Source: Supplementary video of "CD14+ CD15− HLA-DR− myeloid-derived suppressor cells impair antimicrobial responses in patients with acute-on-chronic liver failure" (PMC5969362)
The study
The authors examine CD14+ monocytic cells from human blood in acute-on-chronic liver failure (ACLF), compared with healthy subjects, cirrhosis and acute liver failure, and test how these cells respond to bacteria and bacterial products.

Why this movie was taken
It belongs to the live-imaging (Cell-IQ) phagocytosis assay. Isolated human CD14+ cells were cultured for 24 hours in medium with 25% plasma from healthy subjects or from patients with ACLF, then given 10% human AB serum and pHrodo E. coli Red BioParticles. pHrodo is a pH-sensitive dye that fluoresces more strongly in acidic surroundings, such as inside phagosomes. Greyscale appears to be transmitted light (phase-contrast-like); green is most likely the pHrodo signal in false colour, though the text does not say so. Single panel; neither the caption nor the frames say which plasma was used. The printed clock runs from 0h 00min to 2h 58min over 36 frames, about 5 min apart if evenly spaced. No scale bar.

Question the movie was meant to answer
Do the CD14+ cells take up the E. coli particles, and if so how does uptake vary over time and between cells?

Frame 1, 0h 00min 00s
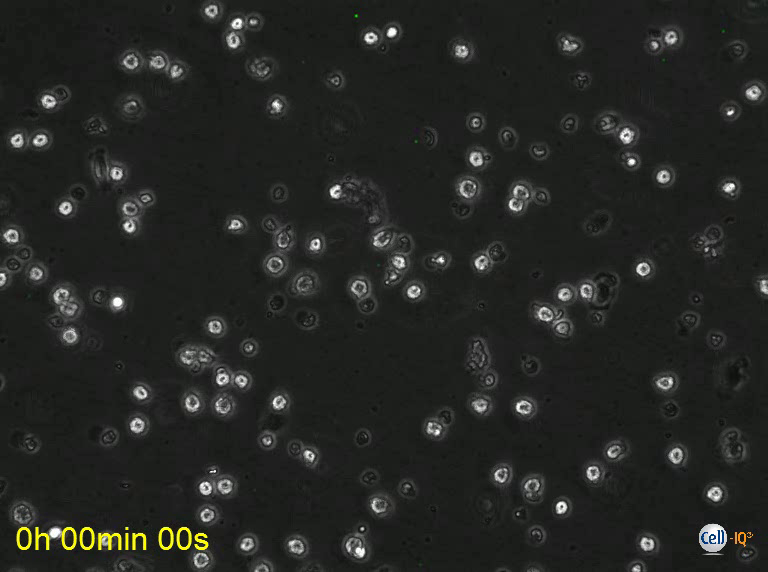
These are human CD14+ monocytic cells, professional phagocytes of the blood, a day after being placed in plasma-containing medium and now offered killed *E. coli* particles. CD14 helps such cells sense bacterial lipopolysaccharide, and the added human serum can supply LPS-binding protein, antibody and complement. Opsonised particles would engage Fc and complement receptors, actin would push membrane around them, and the sealed phagosome would then acidify through proton pumping by the V-ATPase as it fuses with endosomes and lysosomes. Because pHrodo brightens with acidity, the assay reports both engulfment and phagosome maturation; in mouse macrophages, particles that were free or merely bound did not fluoresce [PMC5012892].

At time zero uptake has not registered: no cell body carries clear pHrodo signal. The few tiny, sharp specks lie mostly between cells and are much smaller than a loaded phagocyte, so they are more likely detector artefacts than ingested cargo. Most cells are rounded and refractile, alone or in small clusters, so they are probably loosely attached and little spread. Others are flatter, dimmer or irregular, and some small dark bodies may be dying cells, debris or contaminating cells. This mixture matters, since cells may differ in their capacity to ingest even before the plasma's effect is considered.

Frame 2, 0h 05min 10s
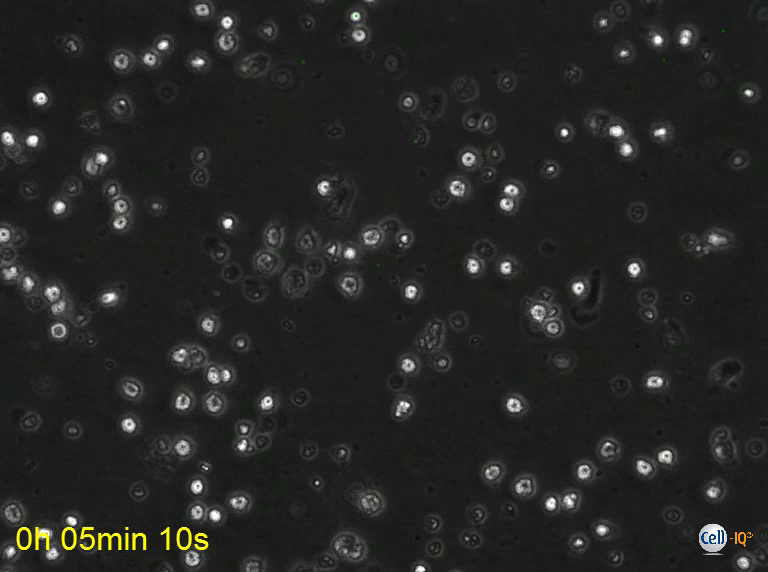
No cell has registered uptake by five minutes: none shows a clear new pHrodo signal that can be assigned to an acidified phagosome. Particle binding or early engulfment could already be under way, since a particle in a still-neutral compartment would be nearly dark.

One speck now overlaps a rounded cell, but this is not ingestion. The whole field shifts by about half a cell diameter, equally in every quarter, so the plate probably moved under the camera or was settling; the specks do not share the shift, which marks them as camera-fixed rather than particles in the well.

Beyond that shared shift, neighbouring cells rearrange: two rounded cells come into contact, and a few cells regroup into a new cluster. One large cell has a faint granular veil at its edge, possibly a spreading lamella. Some movement may be active crawling, but the poor attachment of rounded cells also allows passive drift.

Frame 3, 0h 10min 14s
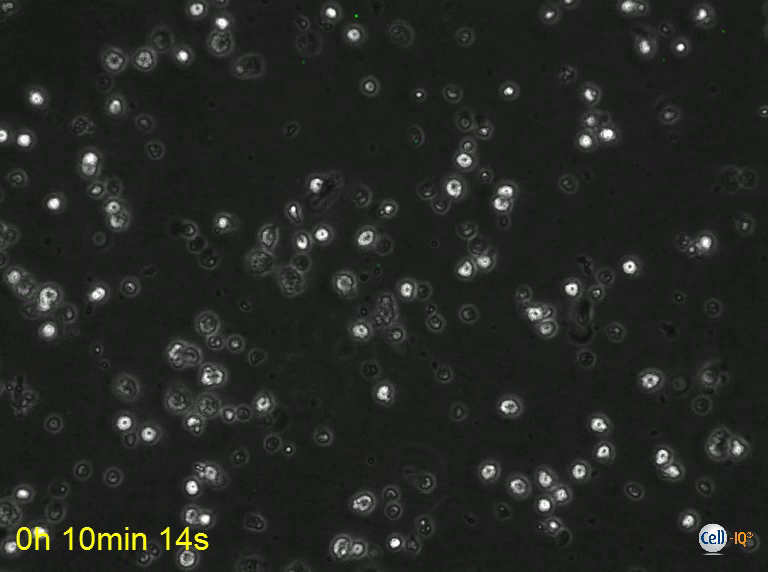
Phagosome acidification has still not registered at ten minutes, as no cell body carries convincing pHrodo signal. The speck that overlapped a rounded cell stays in place while that cell moves off it, and the field shifts again beneath all the specks, so they say nothing about uptake.

Some cells may be starting to spread. In the cluster left of centre, several that were compact and refractile now appear broader, duller and more granular while neighbours stay bright, which suggests flattening by actin-driven adhesion rather than a general focus change. Cells may also have swapped places between frames.

Nearby, a small rod-like body that lay free now seems to sit against a cell with a faint veil. It could be a bound particle clump or debris, but it shows no pHrodo signal. A flat granular cell and two rounded neighbours shift together by about two cell diameters while others barely move, so local fluid flow probably carries loosely attached cells, though crawling remains possible.

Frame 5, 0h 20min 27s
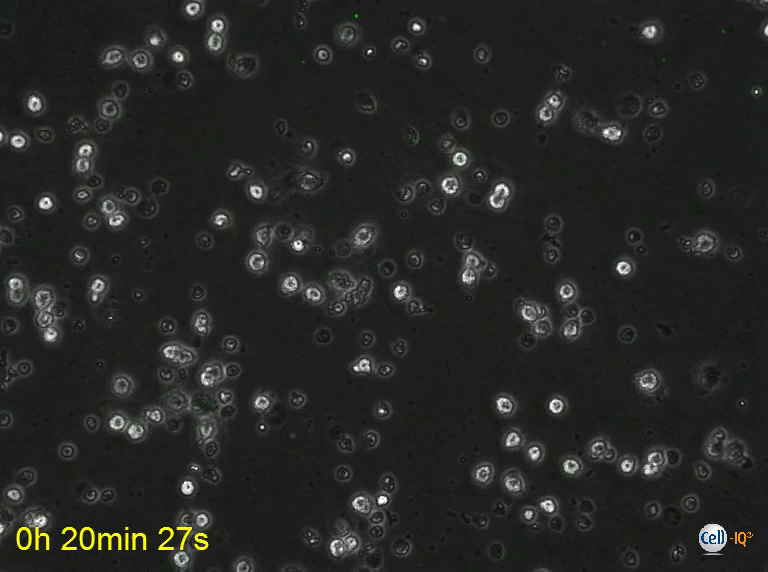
Adhesion and cell-shape change now dominate, and phagosome acidification has only just begun. Many of the larger monocytic cells go from compact and refractile to broader, granular and irregular in outline, including the cell near the right edge that sits among small bodies. This supports actin-driven spreading, although some cells stay bright and a slight focus shift could contribute. Near the centre, a veiled cell first stretches into a long arc, then shortens into a flatter spindle with a trailing veil. That sequence suggests active protrusion and retraction rather than drift alone. Small, dim cells still shift and regroup, so they are probably poorly attached.

Two cells now carry a very faint pHrodo signal: one flat, granular cell within the left-of-centre cluster and one still rounded, refractile cell above and right of centre. Both may hold early acidifying phagosomes, but they are near background and need to persist and brighten. That one is flat and the other rounded suggests that spreading is not needed first. The other specks remain fixed as cells move past them. Most cells therefore show no detectable acidified cargo at twenty minutes, though bound or newly engulfed particles could still be dark.

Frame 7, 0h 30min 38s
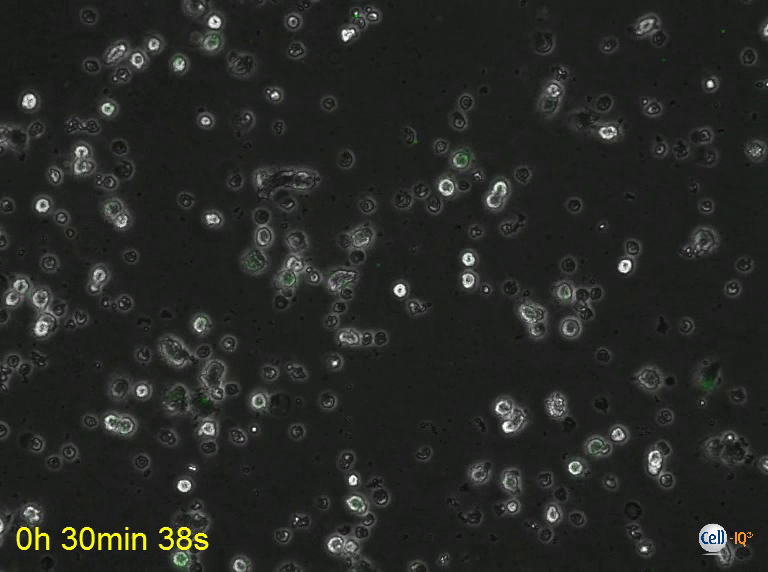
The CD14+ cells have begun to acidify ingested *E. coli*. By 25 minutes pHrodo signal is visible in several cells, and by 30 minutes it has brightened in many of these and appeared in others. It stays within cell bodies as they shift, unlike the fixed specks, so maturing phagosomes now explain it best. The faint signal in the left-of-centre cluster has persisted, supporting my tentative reading of early uptake.

Cells differ widely. A very flat cell near the right edge carries the strongest, patchy signal, perhaps several phagosomes gathering, while both rounded and spread cells show weaker signal, so full spreading is not required. Many large cells and nearly all the small, dim ones remain dark; these may have met few particles, hold them in still-neutral phagosomes, or not be competent phagocytes.

Spreading continues, with more cells becoming granular and irregular. The veiled cell near the centre now forms a long granular band, perhaps together with a neighbour.

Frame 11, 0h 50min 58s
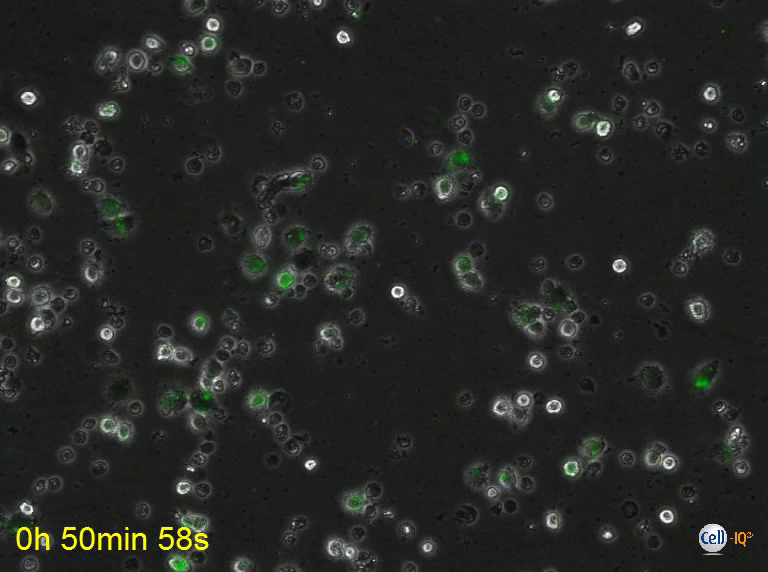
The CD14+ cells are now in the main phase of phagosome acidification: pHrodo signal rises from frame to frame in cells that were already positive, and positive cells roughly double from about 20 to about 40 in 20 minutes. Continued uptake and deeper acidification of earlier cargo probably both contribute, and brightness alone cannot separate them. In several flat cells the signal gathers into one off-centre patch, as in the right-edge cell, now spindle-shaped with its cargo toward one end. Dynein-driven transport of phagosomes along microtubules could do this.

Spreading and uptake often go together. In an upper-left pair, one refractile cell flattens within five minutes and gains signal about five minutes later, beside a neighbour that was already weakly positive, and the long granular band near the centre narrows and gains signal at one end. But the link is loose: a rounded cell left of centre is among the brightest, while two cells flatten into dark, thin discs with little or no signal. Some compact, refractile cells and nearly all the small dim ones also remain negative, so the differences between cells are widening.

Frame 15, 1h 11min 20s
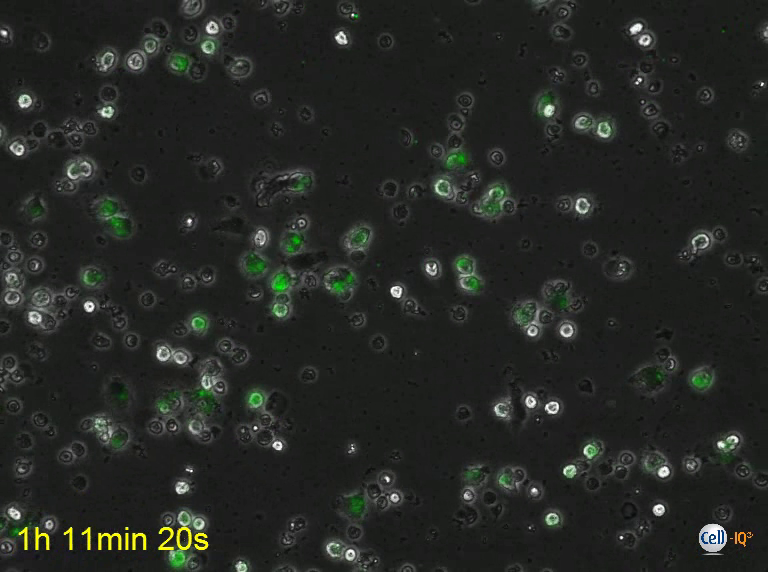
Phagosome acidification is still advancing, with positive cells brightening further and late responders bringing the number to about 50. In a touching pair right of centre, the upper cell was already positive while its neighbour was nearly dark; the neighbour's pHrodo signal then climbs over about 15 minutes until it nearly matches. A granular cell beside a bright rounded one follows a similar course. These delays probably reflect different times of particle encounter, ingestion or phagosome maturation.

The left-hand of the two flat, dark discs I noted earlier now shows a weak patch, so it was a slow responder rather than a non-phagocyte; the one in the central cluster spreads further and is still dark. Spreading neither guarantees uptake nor is permanent: at lower right an already granular cell flattens by 1h 11min into a long dark body without clear signal, whereas the strongly positive right-edge spindle rounds up within five minutes and keeps its cargo.

One refractile, pHrodo-negative cell travels several diameters past a stationary neighbour. Most other mobile cells move in much the same direction, so passive flow explains it better than crawling. Many compact cells and most small dim ones stay negative.

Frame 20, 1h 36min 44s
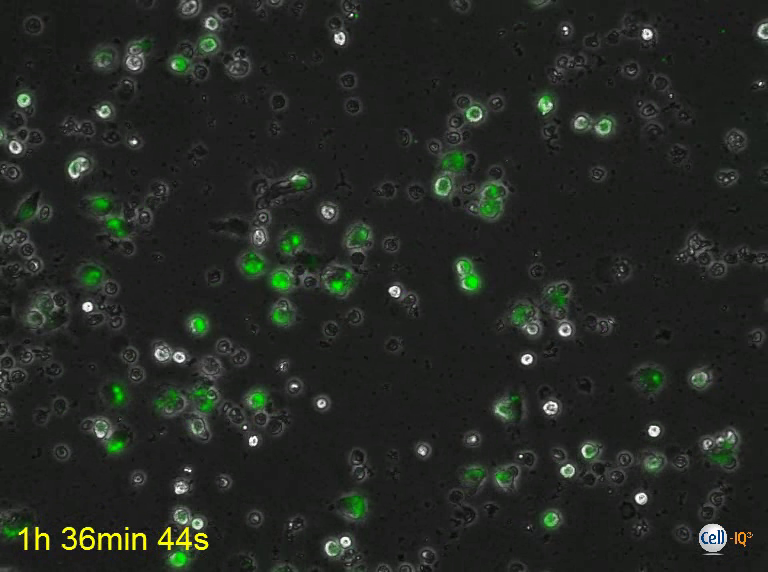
The CD14+ cells are still acidifying cargo, now mostly by intensifying what they hold: total pHrodo signal about doubles in 25 minutes while the number of positive cells stays near 50. In the touching pair right of centre, the late-starting cell overtakes its neighbour, so a late start need not mean limited capacity. A thin, very flat cell at left goes from weak to strong signal. A refractile cell at lower right turns clearly positive from about 1h 16min, and the dark, thin cell beside it gains a patch by about 1h 26min.

The right-edge cell that had rounded up, one of the first responders, instead loses more than half its signal after about 1h 21min while still rounded. Its flat neighbour brightens over the same minutes, so a general focus or lamp change is unlikely; phagosome neutralisation or cargo loss fits better.

One refractile cell moves several diameters into a cluster and turns positive on the way, so firm spreading is not required. Other refractile and small dim cells move in much the same direction, while spread, positive cells hold place. That favours passive drift of weakly attached cells. Most small dim cells remain negative.

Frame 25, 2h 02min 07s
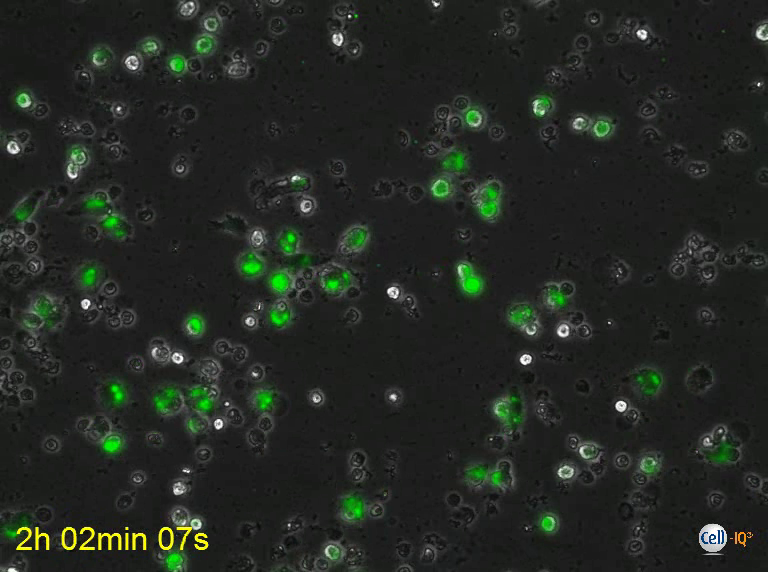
The CD14+ cells are filling and maturing what they hold rather than recruiting: total pHrodo signal rises by about half, yet no clear new responder joins. A granular cell in the far-left cluster brightens markedly, and a thin, flat cell near the centre, long dark, gains diffuse signal. One bright rounded cell left of centre spreads gradually while keeping its cargo, so spreading can follow uptake. The end of recruitment could reflect fewer accessible particles or exhausted responders.

Gain is not universal. The rounded right-edge cell, one of the earliest and strongest responders, keeps fading and has almost no signal by 1h 52min, yet stays refractile until 1h 57min; by 2h 02min it is dark and granular. The cargo therefore lost its acidity, or left, before the cell collapsed, so membrane rupture cannot explain the fading. A phagosome failure in a failing cell is possible. Collapse probably means lysis, though flattening is not excluded. Two rounded cells at lower right also dim in one step, perhaps from focus.

One refractile cell travels past a strongly positive cell and stays negative; it follows the direction of other weakly attached bodies, so drift is likely. Most small dim cells remain negative after two hours, strengthening the case that they are poor phagocytes or not monocytes.

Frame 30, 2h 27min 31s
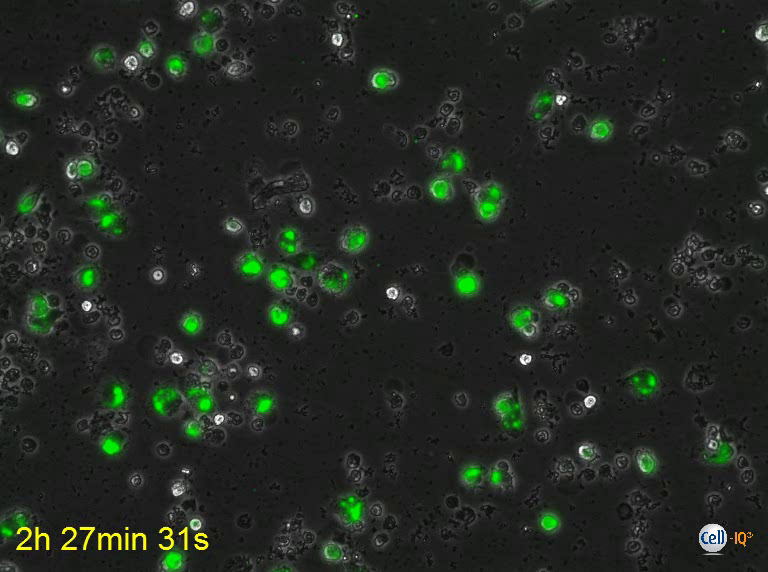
Signal is now being gained and lost: surviving CD14+ cells hold or deepen their acidified cargo while individual cells seem to die. A positive rounded cell at lower right collapses and loses its signal by 2h 07min. The positive cell at the end of the granular band does the same between 2h 17min and 2h 22min, and in the touching pair right of centre the refractile upper cell becomes a dark ghost between 2h 22min and 2h 27min while its partner stays bright. Such abrupt paired losses favour membrane rupture with phagosome neutralisation over focus drift, because neighbours are unchanged. A refractile cell near the band, without clear cargo, collapses into dark granules too, so ingestion need not be the trigger. Pyroptosis or necrosis are possible, but untested here. In one spread central cell, one cargo patch fades while another persists, so loss can also be local.

A strongly positive rounded cell that had rested for about half an hour against small cells comes loose after 2h 07min and moves up and then left, about one cell diameter per five minutes. Free negative cells drift in much the same direction, so detachment and flow explain it at least as well as crawling. A dark veiled cell left of the central cluster retracts, rounds up and becomes weakly positive. Small dim cells stay mostly negative.

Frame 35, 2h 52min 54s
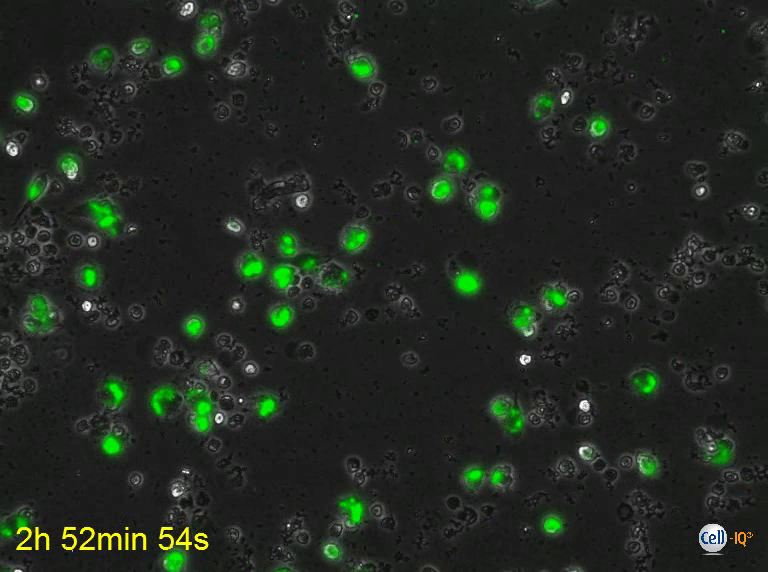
The number of positive CD14+ cells is level at about 50, but their acidified cargo still deepens: total pHrodo signal rises by about a fifth since 2h 27min, and the brightest cells saturate the display, so this is a minimum. Movement and losses continue. The strongly positive cell that had come loose stops by about 2h 32min and then broadens against a group of small cells, so a full load still permits attachment and spreading. At far left, two positive cells elongate and extend tapered processes, consistent with cytoskeletal polarisation.

Nearby, a refractile body beside a positive cell comes to overlap it by 2h 42min and stays there as the pair compacts. This could be engulfment of a dying neighbour, but simple overlap is not excluded.

Cells continue to fail with and without cargo. A positive rounded cell at the lower edge loses refractility and most of its signal between 2h 37min and 2h 42min, while a negative cell right of the central cluster turns dark and granular by 2h 37min and another in the lower-left cluster by 2h 42min. Death is likely, though flattening is possible. A refractile negative cell drifts several diameters alongside a granular fragment on a similar path, which favours passive flow. Small dim cells remain mostly negative.

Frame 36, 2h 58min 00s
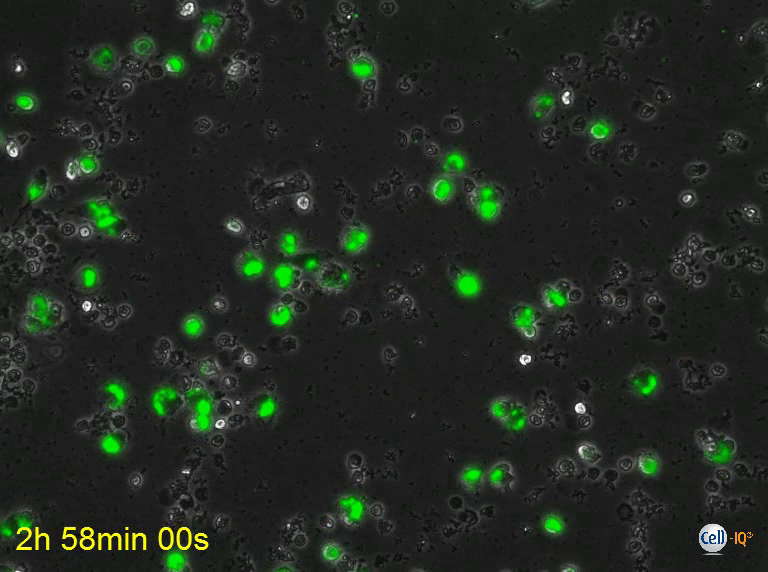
The CD14+ cells end the movie with recruitment finished but acidification still creeping up: nearly all positive cells keep their cargo, no clear new responder appears in these last five minutes, and total pHrodo signal edges up again by a few per cent. In two cells at lower left the signal forms a crescent, one of them sharpening from a broader patch, probably phagosomes crowded around a nucleus or large vacuole.

At far left, the positive cell and the refractile body that had overlapped it separate and now lie side by side. That argues against my suggestion of engulfment; it was overlap or transient contact. The tapered cell just below keeps its long trailing process and its cargo while its opposite end narrows, so it stays polarised. Several weakly attached cells shift again, and a refractile cell at lower left is replaced in place by dim granular material, most simply by collapse and death.

Overall, many large cells took up particles at different times and to different extents, while most small dim ones never did. Without knowing the plasma used, this cannot be attributed to disease.

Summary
CD14+ monocytic cells bind opsonised *E. coli* particles, engulf them by actin-driven phagocytosis, and acidify the phagosome; this is known from other work. pHrodo reports the acidification, so binding and early engulfment stay nearly dark. At 0h most cells were rounded, refractile and negative. By 20 min many were flattening and becoming granular, with two faint positives. Signal appeared in several cells by 25 min, about 20 by 30 min, about 40 by 51 min and about 50 by 1h 11min, after which the number barely changed. Loaded cells kept brightening to the end: total signal doubled between 1h 11min and 1h 36min and rose by at least 60% between 2h 02min and 2h 58min. Cargo often gathered off-centre. A few positive cells lost their signal, probably by dying, and bright refractile bodies fell from about 130 to about 35 as cells flattened or collapsed. Most small dim cells never became positive. Weakly attached cells drifted mostly in one shared direction, while most positive cells held place. One loaded cell came loose, moved much the same way, then settled and broadened; drift explains it at least as well as crawling.

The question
Yes: many CD14+ cells very probably took up the particles. Signal was absent from cell bodies at 0h, established in many by 1h 11min, and stronger at 2h 02min and 2h 58min. It stayed with cells as they moved or changed shape, unlike the specks, which were fixed to the camera. Uptake varied in onset, mostly between 25 min and 1h 16min with a few slow cells later, in strength and in persistence, and many cells stayed negative. The movie answers clearly that acidified cargo accumulates and has not levelled off by three hours, but only partly how uptake itself varies, because brightness combines particle number with pH and true engulfment times are hidden. There is no inhibitor control or known plasma, so disease effects cannot be judged.

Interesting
First, cargo was lost in two ways. Some positive cells lost signal and refractility together within five minutes, as in the touching pair right of centre between 2h 22min and 2h 27min; membrane rupture neutralising phagosomes would do this. The right-edge cell, one of the first responders, instead faded from about 1h 21min and collapsed only between 1h 57min and 2h 02min, while its neighbour brightened, so its phagosomes probably failed first. I am moderately confident of death, not of its type. A membrane-impermeant DNA dye, a pH-independent particle dye, and caspase-1 or gasdermin D inhibition would test this.

Second, fine dark specks and granular clumps between and around cells increase about fivefold from 0h to 2h 58min. They may be settling particles, platelets or cell debris. Settling particles could explain part of the 25-minute lag. I am unsure; particles carrying a pH-independent dye, and centrifugation to synchronise contact, would show this.

Third, cargo gathers into off-centre patches or crescents in spread cells. The pattern is clear, but phagosome transport by dynein is a guess: in macrophages large phagosomes travel persistently to the nucleus while small ones move both ways [PMC5719076], and crowding beside the nucleus could suffice. Confocal imaging with nuclear, tubulin and LAMP1 labels, plus dynein inhibition, would separate these.

